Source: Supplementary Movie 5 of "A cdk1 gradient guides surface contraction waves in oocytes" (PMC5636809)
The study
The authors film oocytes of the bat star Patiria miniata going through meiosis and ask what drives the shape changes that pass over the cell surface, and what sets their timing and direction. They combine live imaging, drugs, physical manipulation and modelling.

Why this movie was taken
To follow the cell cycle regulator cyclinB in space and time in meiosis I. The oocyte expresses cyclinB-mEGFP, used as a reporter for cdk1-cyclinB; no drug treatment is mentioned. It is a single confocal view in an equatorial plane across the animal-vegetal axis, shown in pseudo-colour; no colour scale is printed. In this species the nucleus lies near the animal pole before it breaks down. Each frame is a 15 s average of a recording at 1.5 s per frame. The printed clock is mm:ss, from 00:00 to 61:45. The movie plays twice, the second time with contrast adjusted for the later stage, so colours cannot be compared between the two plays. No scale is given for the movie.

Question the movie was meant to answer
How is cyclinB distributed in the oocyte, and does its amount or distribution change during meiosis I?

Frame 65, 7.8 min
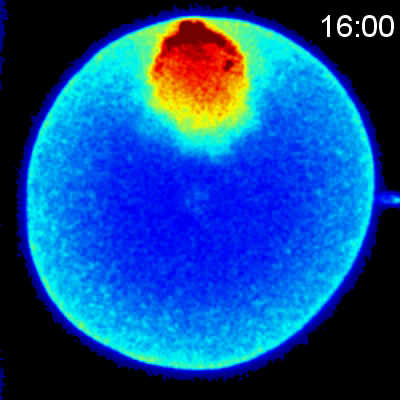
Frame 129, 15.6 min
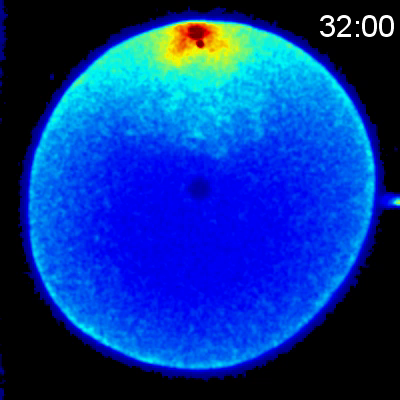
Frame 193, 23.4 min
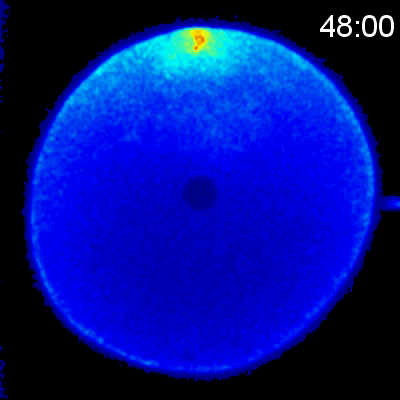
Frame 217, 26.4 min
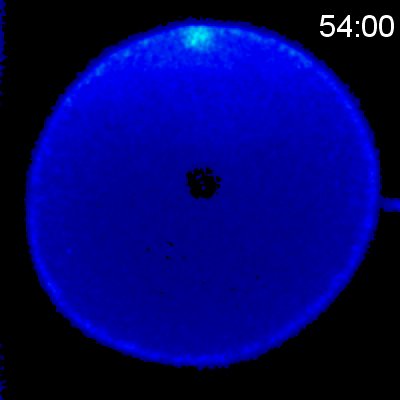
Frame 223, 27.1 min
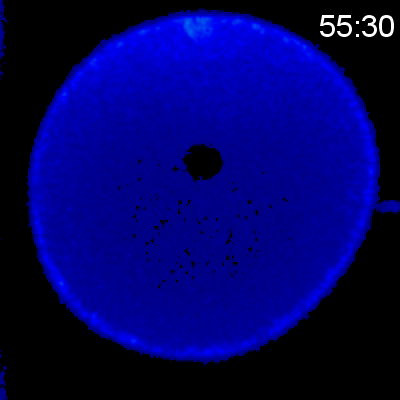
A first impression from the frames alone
The cyclinB boundary stays where the deep face of the germinal vesicle was, including one fixed tongue. Seen: after breakdown the bright region fades and loses its plug, yet its deep limit lies close to the original deep face of the nucleus from about 18:00 to beyond 47:00. A small off-axis tongue at that edge remains recognisable for many minutes, at least through 36:00. Known: a freely mobile soluble protein should blur such an edge over tens of minutes unless it diffuses very slowly. Inference: cyclinB could be bound or hindered, or the old nuclear space could remain a yolk-poor domain with more accessible volume and less light loss. The second option would mean part of the apparent gradient maps cytoplasmic composition rather than cyclinB concentration. The margin also extends sideways beyond the old nucleus, so yolk exclusion alone may not suffice.

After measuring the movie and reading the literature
Former nucleus leaves a lasting bright footprint
In four of four fluorescence movies, one egg cell each, the place where the nucleus lay stays brighter for half an hour or more after it breaks open, so part of the deep edge of the cyclin B gradient may reflect the local make-up of the cytoplasm; the cause was not tested.

No inert tracer was filmed, so the cause of what follows is untested, and my diffusion-model comparison did not settle it.

When a starfish oocyte enters meiosis, its large nucleus breaks open and releases stored cyclinB. One would expect the old nuclear border to fade. In the one cyclinB oocyte it does not fully do so. After converting the pseudo-colour back to intensity (the two plays are linear copies), the half-height of the deep margin lies within a few pixels of the old nuclear face from 20 to 45 min. An off-axis tongue is visible from 17 to about 44 min, drifting about 10 px deeper; its contour correlates 0.70 with 18 min at 30 min and 0.54 at 36 min. The margin first softens, from 15 to 3-4 %/px by 18-20 min.

The paper's other movies help. The nuclear footprint stays bright in all four fluorescent oocytes, with three reporters. In one of the four, myosin II was darker in the nucleus than outside before breakdown, yet still two-fold brighter there at 45 min. A nuclear store cannot explain that oocyte; it could contribute in the others. The simplest inference is a space poor in yolk and organelles, giving proteins more room or losing less light. Against this, myosin II peaked at 6.6-fold, more than exclusion alone should give, so binding probably adds. The sharp edge also repeats less well than the footprint itself.

The cyclinB gradient is nevertheless real in this oocyte. Dividing by the frame before breakdown removes fixed differences outside the nucleus; cytoplasm near the animal pole then reaches 1.7-2.2 times vegetal at 44 min. The authors measure just this subcortical zone (Fig. 3e,i,j), so their conclusion stands.

How much of the interior margin is composition is unsettled. Uniform diffusion at 8 um2/min fits the coarse profile as well as a footprint model, but leaves the margin too soft at 25 min, 1.8 against 3.4 %/px. Fine structure survives as if diffusion were ten or more times slower, yet static texture persists in vegetal cytoplasm too. The edge ratio is steady at 1.75-1.80 but rises against deeper cytoplasm. The published value, 87 um2/min, fits poorly unless the cytoplasm is treated as uneven.

The paper shows the gradient and cites slow diffusion; I found no mention of the deep edge, tongue or footprint. The principle is known in C. elegans, where volume exclusion concentrates tubulin and tetrameric GFP in the old nuclear volume (PMC11222656). This is probably a starfish case. Inert dextran imaged with cyclinB would decide.

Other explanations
(a) Slow diffusion of a formerly nuclear pool without a composition step. About 25%. For: uniform D=8 um2/min with loss 0.025/min fits as well overall as any footprint model (relative error 0.094; t=0 map alone 0.089; with footprint 0.091). Against: underpredicts margin slope at 25 min (1.8 vs 3.4 %/px), would blur the tongue, and does not explain NMYII. (b) Binding or retention on nuclear actin, matrix or envelope remnants, possibly different for each probe. About 17%. For: NMYII's 6.6-fold peak; starfish F-actin fills the nuclear region and forms on envelope remnants; the paper's model has cyclinB production in the nuclear region. Against: three different reporters share the footprint. (c) Light loss alone: not separable from volume here; counted in the lead. (d) Display, drift or bleaching artefact: about 3%; linear scaling verified, cell-centre drift a few px, edge precedes the droplet.

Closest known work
Nearest: PMC11222656 (opened by passages). In C. elegans meiosis soluble and unpolymerisable tubulin and tetrameric GFP concentrate in the old nuclear volume at breakdown through metaphase I and disperse at anaphase I; yolk granules, mitochondria and lipid droplets are excluded, and measured volume exclusion suffices. Same: lasting enrichment of unrelated proteins in the old nuclear volume. Differs: worm, smaller, ER-enclosed, 1.2-fold for tubulin, no cyclinB gradient. Left as new: the same kind of footprint in starfish oocytes and its possible share in the cyclinB-GFP interior profile. PMC5788506 (opened by passages): F-actin fills the starfish nuclear region and forms on envelope remnants. PMC7028370 (opened by passages): 500 kDa dextran floods the starfish nucleus; rupture is described as rapid, complete mixing. Terasaki et al. 2003 on starfish cyclin B could not be opened, so prior description there is unchecked. PMC6264906: not opened.

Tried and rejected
Display scaling as cause: rejected. Fine diffusion fit as proof of immobile cyclinB: rejected, vegetal texture persists equally. Model comparison as proof of a footprint step: rejected, uniform D=8 and the t=0 map alone fit as well. Model run with NaN: discarded. Axial slope at y=178-182 after 26 min: discarded, it is the droplet. Composition as sole cause of the gradient: rejected by the t=0 normalised map. Sharp fixed edge in other movies: not reproduced well, outlines approximate and oocytes shift.

